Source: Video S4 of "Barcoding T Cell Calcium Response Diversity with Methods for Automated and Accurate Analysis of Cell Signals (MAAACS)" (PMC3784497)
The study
The authors load T cells with a visible-light calcium dye, film them by confocal microscopy, and develop software (MAAACS) that filters the images, detects and tracks each cell, and measures its calcium signal over time.

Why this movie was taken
It illustrates one image-processing step, the median filter used to remove electronic detector noise before cell detection. A title card says 3A9 T cells (a mouse CD4+ T cell hybridoma) loaded with calcium indicator, upon COS-7 I-Ak HEL stimulation: COS-7 cells made to present the lysozyme peptide these T cells recognise. The dye (BD PBX, by the methods) brightens when intracellular calcium rises. The view is a tilted 3D surface plot of a small zone of the Video S3 field; height and arbitrary pseudo-colour appear to show filtered fluorescence intensity, not physical cell height. The methods give one image every 7 s; a clock is printed top left (apparently min:s). No scale is given for the zone. The file contains many repeated frames.

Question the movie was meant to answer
After median filtering, how do the fluorescence signal and position of T cells in this zone behave over time?

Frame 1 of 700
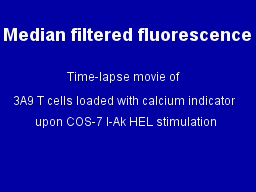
The system is a T cell meeting its antigen. 3A9 cells, a mouse CD4+ hybridoma, carry a T cell receptor that recognises a hen egg lysozyme peptide held in the MHC class II molecule I-Ak, and the COS-7 cells have been engineered to display that complex. From other work on T cells, receptor engagement activates Lck and ZAP-70, then PLCγ1, which makes IP3. IP3 empties calcium from the endoplasmic reticulum, STIM1 senses the loss, and Orai1 channels in the plasma membrane open to let in more. The resulting rise, which may be transient, sustained or oscillating, drives NFAT into the nucleus and also tends to slow a crawling cell, helping it hold its contact.

The dye inside each T cell brightens as calcium rises, so signal strength should report activation and its location should report the cell's movement. With a single-intensity dye, however, loading and focus also affect brightness, so change within one cell is more informative than differences between cells. Median filtering should suppress detector noise while keeping cell-sized signals that last over successive images.

No cell is visible yet: this frame is a title card naming the cells and stimulus, so their resting calcium and contact state remain unknown.

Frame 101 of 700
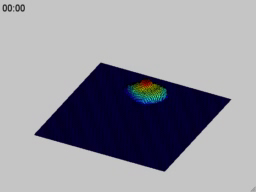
A single T cell, or possibly two touching cells the plot cannot separate, occupies this zone at the clock's zero. It already emits enough BD PBX fluorescence to stand clear of its surroundings, as expected of a loaded cell even at rest, because some dye binds calcium at the roughly 100 nM typical of resting T cells. One time point therefore cannot tell us whether its receptors have been engaged; this is the level against which later change should be judged.

The signal forms one compact mound, strongest in a small region and falling toward the rim. A rounded cell probably gives this profile because more dye-filled cytoplasm lies in the optical section away from its thin edges. The peak could also reflect uneven dye or locally higher calcium, so it does not by itself mark a synapse. The COS-7 partner is not identifiable, probably because it carries little dye, so contact remains unknown.

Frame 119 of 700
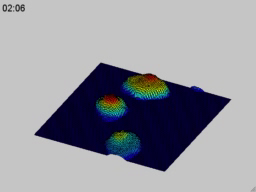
T cells are now accumulating in this zone, probably as suspended 3A9 cells settle onto the COS-7 layer and enter the optical section. One appears between 0:56 and 1:24 and a second, brighter one between 1:24 and 1:52, both cell-sized when first seen, without a visible crawl from the founding cell or across the zone. A calcium rise in cells already present could look the same if resting dye falls below the displayed background, so arrival and activation cannot yet be separated, and my assumption that resting cells are visible is less secure.

The founding cell stays nearly in place while its strong BD PBX signal broadens by 0:56, then narrows toward one side by 2:06 as its footprint remains wider. This fits a modest calcium rise and partial decline in a cell spreading on its target, although settling through focus or a second touching cell could contribute. The dimmer newcomer may differ in loading, depth or calcium.

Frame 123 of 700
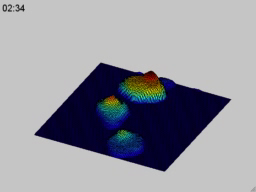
The founding T cell now begins a calcium rise of its own. Its BD PBX signal is steady or slightly falling until about 2:27, then climbs by roughly half by 2:34, while its two neighbours keep nearly the same signal, so a shared focus shift or loading difference does not explain it. Their pseudo-colour falls mainly because the colour scale follows the brightest cell. In the founder, the gain is greatest in one off-centre part. Free calcium usually evens out across a small cell within seconds, so this peak may mark the first moments of a rise that has not yet spread, or a thicker lobe or second touching cell.

The brighter newcomer extends a weak margin toward the dimmer cell by 2:20, and its footprint grows by about a fifth as its peak softens a little. That fits a freshly arrived cell spreading on its target, with no need for a fall in calcium. The dimmer cell keeps both its footprint and its signal.

A faint signal also appears beside the founder at 2:34, possibly another arriving cell.

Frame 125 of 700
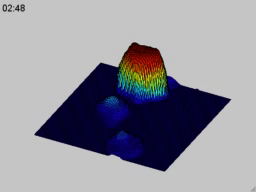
The founding T cell now fires a large calcium rise. Its BD PBX signal roughly doubles or more in height within 14 s, most of it probably within a single 7 s imaging interval, while its footprint barely changes. Spreading or slow settling would not easily do this. The gain also fills nearly the whole cell, replacing the single off-centre peak with a broad plateau, as expected when free calcium floods the cytosol. This favours one cell over two touching ones, though two firing together remain possible. The likely cause is receptor engagement: IP3 empties the endoplasmic reticulum, then Orai1 entry sustains the rise. The COS-7 contact remains unseen.

The neighbours do not share the rise, so triggering is cell by cell. Their mounds keep nearly the same height although their pseudo-colour falls, as expected if the colour scale follows the brightest cell.

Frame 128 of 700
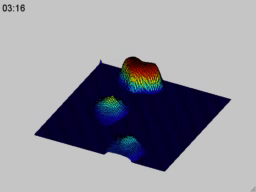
The founding T cell ends its first large calcium rise. Its BD PBX signal holds a broad plateau from 2:48 to 3:02, then loses roughly half its height by 3:16, making this a brief transient and weakening my suggestion that Orai1 entry was sustaining it. The cell probably clears calcium with plasma membrane (PMCA) and endoplasmic reticulum (SERCA) pumps as release or entry wanes; in other T cells, such spikes can repeat. It stays far brighter than its neighbours, so recovery may be incomplete.

The founder's margin nearest its neighbours also draws back, so shape or focus change may add to the fall. Its top now dips between two unequal humps, reopening the possibility of a lobed cell or two touching cells.

The neighbours keep similar heights while their pseudo-colour climbs, supporting a scale set by the brightest cell rather than new activation. The farther neighbour shifts sideways, with more of its signal cut by the zone's border, and the faint signal behind the founder disappears, probably by moving out of the zone or of focus.

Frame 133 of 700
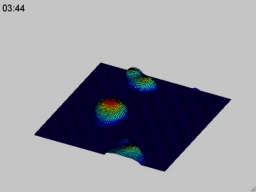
The founding T cell completes its calcium recovery: its BD PBX signal drops steeply by 3:30 and again by 3:44, ending well below the middle neighbour's level. That fits calcium release and entry staying low while PMCA and SERCA pumps clear the cytosol, and it resolves the incomplete recovery I noted earlier. The founder ends at only about half the signal it had in the minute before its spike, when it was no brighter than the middle neighbour. Pumping back to rest need not go that far, so rounding up, retraction or leaving focus probably adds to the loss.

As it fades, a cleft separates a small lobe from a larger one and the footprint shrinks to less than half its spike size. Both lobes decline together, as expected of one lobed cell sharing its cytosol, but two touching cells triggered together still fit.

The middle neighbour keeps its place and height, so its stronger pseudo-colour again reflects rescaling. The farther neighbour's signal shrinks toward the zone's border, leaving a faint patch behind by 3:44, possibly a trailing margin or another cell, which suggests movement or a focus shift.

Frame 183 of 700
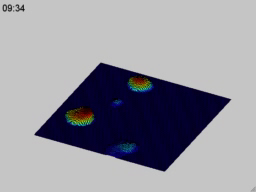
The T cell at the founder's site begins repeated calcium rises. The founder's small lobe and body fade together and are nearly gone by 4:19; the edge signal at 4:40 belongs to a separate cell beyond the border in the study's full-field movie, so one lobed cell remains the simpler reading. A faint patch persists at the site until 5:36, then refills in place into a small, rounded signal by 6:04-6:18. It dims by 7:07, peaks at 7:35-7:49, dims again by 8:24 and peaks at 8:45 and 9:13. Such one-to-two-minute cycles over a fixed site fit calcium release and refilling, although the first refilling could include a return to focus or a replacement cell.

The middle neighbour elongates by 4:40 with tapered ends, shortens, and ends rounded about one cell width away. This fits actin-driven crawling with rear retraction, without a large calcium spike. A small patch appears on the side it left, possibly left-behind membrane or another cell.

The near-border cell leaves the zone by about 5:00. A cell straddling that border, probably the same one, then fires a large calcium spike from 6:46 to 7:28 while pushing a process back inside. Its signal is undetectable by 8:10, and a dim one appears inside the border from 9:06.

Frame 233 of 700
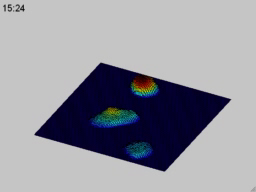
The cell at the founder's site continues its repeated calcium transients, and they grow larger. Its BD PBX signal is low at 9:48, high from 10:16 to 11:40, low by 12:22, briefly high near 12:43, low again at 13:25, then highest at 14:00-14:28 and easing by 15:24, while its footprint hardly changes. Shape change would not readily do this, so store release and refilling, with Orai1 entry and pump clearance, are probably cycling about every two minutes. If this is the founder, its first spike was not the end of signalling.

The crawling neighbour shifts inward by nearly its own width between 10:44 and 11:12, then holds its body there. By 13:32 it sends out a protrusion, which widens by 14:28 as the body's peak flattens, then shortens by 15:24. This fits actin-driven probing that redistributes cytoplasm without a large spike, though a second touching cell is possible. The small patch beside it fades away.

The near-border signal almost vanishes at 10:30, then brightens gradually into a rounded mound by 12:36, more like a cell settling into focus. At about 14:42 it roughly doubles and is back down by 15:10, in the same place: its first brief calcium transient as a visible mound, unshared by the others.

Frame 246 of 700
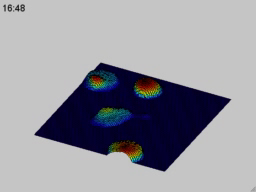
The T cell nearest the near border now fires a second, much larger calcium transient, about one minute after its first small one. Its BD PBX signal rises modestly by 15:38, climbs several-fold by 15:52, and falls most of the way back by 16:06. Movement through focus would not readily reverse this fast. Store release and rapid pump clearance fit better, probably after receptor engagement, with stores refilled enough in a minute to release again. A partial rise by 16:48 may start another cycle, but its signal now spreads across the border, so movement or a touching cell could contribute.

The cell at the founder's site keeps nearly the same height throughout; its pseudo-colour drop at 15:52 is rescaling, so triggering remains cell by cell.

The middle cell holds its body and sends out a thin process by 16:06, longer by 16:48, probably actin-driven probing. Beyond it, a cell-sized signal appears by 16:06 and stays put, with a bright off-centre peak over a dimmer skirt. It may be an arriving cell spreading, or one whose calcium rose.

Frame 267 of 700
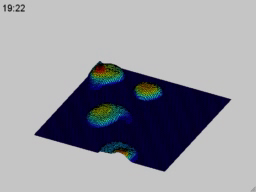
The T cell at the near border now signals repeatedly. Its BD PBX signal rises at 16:48 into another several-fold surge at 17:02, is still raised at 17:16, collapses by 17:44, surges several-fold again between 18:12 and 18:40, and is low by 19:22. Because it returns to roughly the same dim profile in the same place, calcium cycling explains this better than movement. Its last three surges come one to two minutes apart, probably as stores refill through SERCA and Orai1 between releases, though the border hides part of the cell.

The cell at the founder's site also cycles, but more gently and on its own schedule: it dips by about a third at 17:30, recovers by 18:19, then falls to about half by 19:22, so the two cells are not synchronised.

The middle cell withdraws its thin process by 17:16, then bends out a broader one by 19:22, again probing without a spike.

The far-corner cell loses its off-centre peak by 18:12, shifts toward the corner, and brightens by 19:22 with a faint trailing margin. It is therefore motile, perhaps with rising calcium or a second cell entering.

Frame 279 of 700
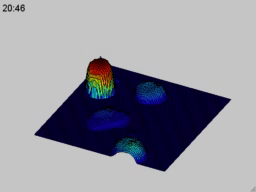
The T cell emerging beside the far-corner cell now fires the next large calcium transient. What I called a trailing margin widens by 19:36 and becomes a rounded mound by 19:50. The corner signal then shrinks by 20:18 as this mound persists, which fits a cell shifting its body forward through a narrow waist, though two touching cells remain possible. The mound's BD PBX signal is steady from 20:18 to 20:32, then climbs several-fold by 20:46 in nearly the same footprint. That speed favours store release, probably with Orai1 entry, over further movement. The tall signal may hide any cell left at the corner.

The cell at the founder's site brightens modestly by 20:18, even relative to the middle cell, perhaps a small calcium rise; its later colour drop is mainly rescaling. The near-border cell rises again by 20:46, outshining the founder-site cell, and also shifts inward, so movement may contribute to this apparent cycle.

The middle cell draws its bent process into a broader, elongated body without spiking.

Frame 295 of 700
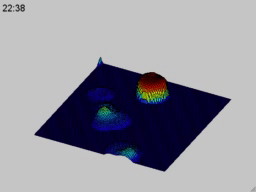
The T cells pass through overlapping but separate calcium cycles. The mound near the far corner has lost much of its BD PBX signal by 21:00 and is a dim patch in the same place by 21:28, at well under half its level before the spike. This supports a brief store release cleared by pumps, perhaps with some rounding or focus loss. The narrow lobe behind it is gone by 21:00, so one cell that moved its body forward and then fired fits best; the small signal still cut off by the corner belongs to a larger cell beyond the zone in the study's full-field movie.

The founder-site and near-border cells both peak at about 21:00, the founder-site cell at roughly twice its earlier level. The near-border cell falls by 21:28, while the founder-site cell declines slowly to about its starting level at 22:17, then rises almost threefold by 22:38. Their different recoveries and the quiet middle cell suggest a coincidental start rather than a shared imaging change, probably with separate receptor engagement and store refilling.

The middle cell builds a sharper lobe at the end toward the far corner while its body narrows, with no whole-cell spike, as expected of actin-driven gathering of cytoplasm. The near-border cell becomes lopsided but shifts only a small fraction of its width, so pump clearance accounts for most of its dimming.

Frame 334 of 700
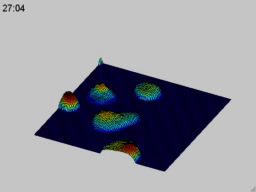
The cell at the founder's site fires two calcium rises in quick succession. Its BD PBX signal falls from its 22:38-22:45 peak back to about its earlier resting level by 23:55, rises again by about half at 24:16-24:37, then sinks slowly to a low level by 26:22, all over a nearly constant footprint. Clearance therefore takes just over a minute after the first rise, slower than the founder's first spike, and the long tail that follows belongs to a second, smaller release. Lingering Orai1 entry against pump clearance could slow that tail, though gradual focus loss could add to it.

As it fades, the middle and near-border cells gain pseudo-colour, largely from rescaling. The near-border cell creeps up by about half without a spike, so its cycling has paused or slowed. The middle cell rounds up by 24:16, then extends a process toward the founder-site side by 27:04 while its body stays put.

The dim cell near the far corner regains an off-centre peak by 24:16 and returns to its pre-spike level, then brightens by about half near 26:43 and eases by 27:04 as its footprint narrows, suggesting recovery followed by a modest calcium rise with reshaping. Beside it, a bright mound appears at the border between 26:36 and 26:50; the study's full-field movie shows it as an already bright cell entering from outside.

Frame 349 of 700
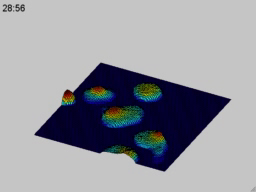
A new T cell joins the group beside the near-border cell, already cell-sized when first seen at 28:28, after an empty site at 28:00. With no crawl from the border visible, it probably settled into the optical section, though a calcium rise could have made an unseen cell visible. By 28:56 it has an off-centre peak and a dim process reaching away, as expected of a cell beginning to spread or probe.

The founder-site cell's BD PBX signal roughly doubles from a low level by 27:46, while the middle cell's signal does not rise, then eases by 28:42: another calcium rise, smaller than its largest spikes but on the same one-to-three-minute rhythm.

The middle cell widens its process and pulls its opposite end in by 28:56, so this protrusion, unlike the earlier lobe, does lead to a short body shift, probably through actin-driven extension and rear retraction.

The bright border mound peaks near 27:46, then narrows and shrinks against the border. In the study's full-field movie it is the inner, brighter part of a signal straddling the border, so it is partly withdrawing outward. The near-border cell also loses height.

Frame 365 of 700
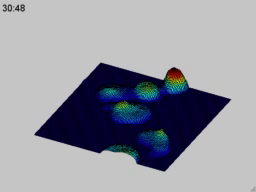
The T cells now shift mainly by crawling, until a calcium-bright cell appears beside the founder-site cell. The far-corner cell extends a dim margin by 29:24, carries its peak along and meets the founder-site cell's edge by 30:20, as expected of actin-driven spreading followed by body advance; the weak bridge between them suggests contact but may be overlapping blur. The middle cell shifts the same way by about a third of its width, leaving a faint patch that is probably its retracting rear. The newcomer broadens its process as its original body dims, so cytoplasm is probably flowing into it.

The bright border signal regrows by 29:52, then leaves the zone by 30:20, withdrawing toward a cell that stays just outside in the study's full-field movie. The tall mound by 30:48 is therefore a different cell. It begins as a faint signal at the border beside the founder-site cell at 30:34 and becomes bright within 14 s, too fast for gradual spreading, so either its calcium rose in place or a calcium-high cell settled in.

The founder-site cell gains signal relative to the middle cell by 30:20, perhaps a small calcium rise; the general colour surge then is rescaling.

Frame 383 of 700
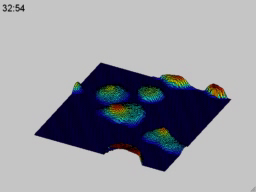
The near-border T cell resumes calcium signalling after several minutes without a large spike. Its BD PBX signal jumps between 32:12 and 32:40 and is partly down by 32:54, as expected of store release followed by pumping; the border still hides part of it. The other cells' colour dip at 32:40 is rescaling.

The tall cell beside the founder-site cell loses much of its height by 31:16, then broadens along the border as its signal persists. Calcium clearance followed by spreading fits, though drift or focus could contribute. A dim signal near the neighbouring corner becomes a bright mound between 32:40 and 32:54. In the study's full-field movie this is the rim of a cell that holds its place at the border and brightens, so its calcium rose; it did not rush in.

The middle cell spreads a dim margin over the side where I saw a faint patch, but its body shifts back by less than a quarter of its width. The patch was therefore probably a margin still attached and re-extended, not membrane left behind. The newcomer elongates to the border, probably by actin-driven extension. The far-corner cell rounds up as its bridge to the founder-site cell vanishes by 32:54, so any contact was brief.

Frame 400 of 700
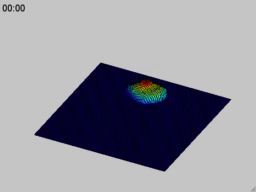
The T cells end the recording unsynchronised, and the sudden single cell at 0:00 is the founding cell replayed, not a loss of the others. In the last two minutes, the corner cell's BD PBX signal climbs further by 33:08 and its visible part is nearly gone by 33:36. The study's full-field movie shows the cell holding its place across the border and dimming over about a minute from 33:22, so this is a calcium spike being cleared, and the abrupt loss here arises because only its rim lies inside the zone. The cell on the border beside the founder-site cell shrinks to a sliver by 33:50, then returns by 34:32, probably drifting across the edge, though calcium cycling remains possible.

The newcomer pulls its long process back from the border and gathers into a compact wedge by 34:32, as expected of actin-myosin retraction. The middle cell holds its place and its off-centre peak. The near-border cell eases from its spike. The founder-site cell is dimmer than its far-corner neighbour at 34:04, then brightens again by 34:46 as a weak bridge between the two reappears; its signal nearly doubles by the last image, so another calcium rise is starting as the recording ends.

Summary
3A9 T cells use their receptor to detect lysozyme peptide on I-Ak. Engagement is known to drive IP3-mediated store release and Orai1 entry, with PMCA and SERCA pumps clearing the calcium that BD PBX reports. One cell, probably single, occupied the zone at 0:00, and others appeared from 1:17, probably by settling. The founding cell spiked from 2:41, then fell to about half its pre-spike signal by 3:44 and nearly vanished. A cell at its site, perhaps the same one, reappeared by 6:04 and then cycled for the rest of the movie, usually every one to three minutes, with its largest peaks near 14:14, 21:00 and 22:45. A cell straddling the near border spiked at about 7:00; the near-border cell, possibly the same, pulsed at 14:42, 15:52, 17:02, 18:40 and 21:00, then again at 32:40. A far-corner cell moved forward, then spiked at 20:46. Meanwhile the middle cell probed, rounded up and crawled without a large spike, probably using actin. The cells remained unsynchronised to the end. The COS-7 cells were never visible, so receptor engagement is inferred, not seen.

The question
The movie answers this partly. After filtering, T cells appear as smooth mounds on a flat background. Most interior cells stay near one place or shift about a cell width, while their signals remain steady or rise and fall in separate transients. Frame 125 shows the founder's spike without its neighbours', frame 246 a process too weak to rival its cell body yet still visible, and frame 334 five main signals, two cut by the border. Frame 400 only replays the start. The companion raw plot of this zone shows the same cells and spikes with a rougher surface, so filtering removes roughness while keeping the events, although this movie alone does not measure noise. The rescaling pseudo-colour, cells cut by borders, uncertain identities and lack of a scale limit measurement.

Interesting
First, three signals fell far below their starting level after a first large spike: the founder's to about a fifth, the far-corner cell's to about a third, and the border cell's of 7:00 to nothing. Later transients at the founder's site and near border mostly returned to their earlier level. The first strong rise may therefore come with rounding, retraction out of the optical section or dye loss. I am fairly sure of the falls, not the cause. A calcium-insensitive dye, z-stacks and labelled COS-7 cells would test it.

Second, the middle cell kept moving without a large spike, the founder-site cell stayed put while cycling, and the far-corner cell moved before its spike and then held its place, suggesting that calcium acts as a stop signal. In other T cells, pauses coincide with calcium signals and Orai1 block reduces pausing [PMC5747518]. Against it, the cell at the near border extended a process during its 7:00 spike. Confidence is low, with so few cells. Correlating speed with calcium across the full field, then clamping calcium, would test it.

Third, several signals have persistent off-centre peaks, such as the far-corner cell at 16:48. These may mark thicker cytoplasm, trapped dye, touching cells or contact sites. I cannot choose between them; a membrane label, a calcium-insensitive dye and z-stacks could.

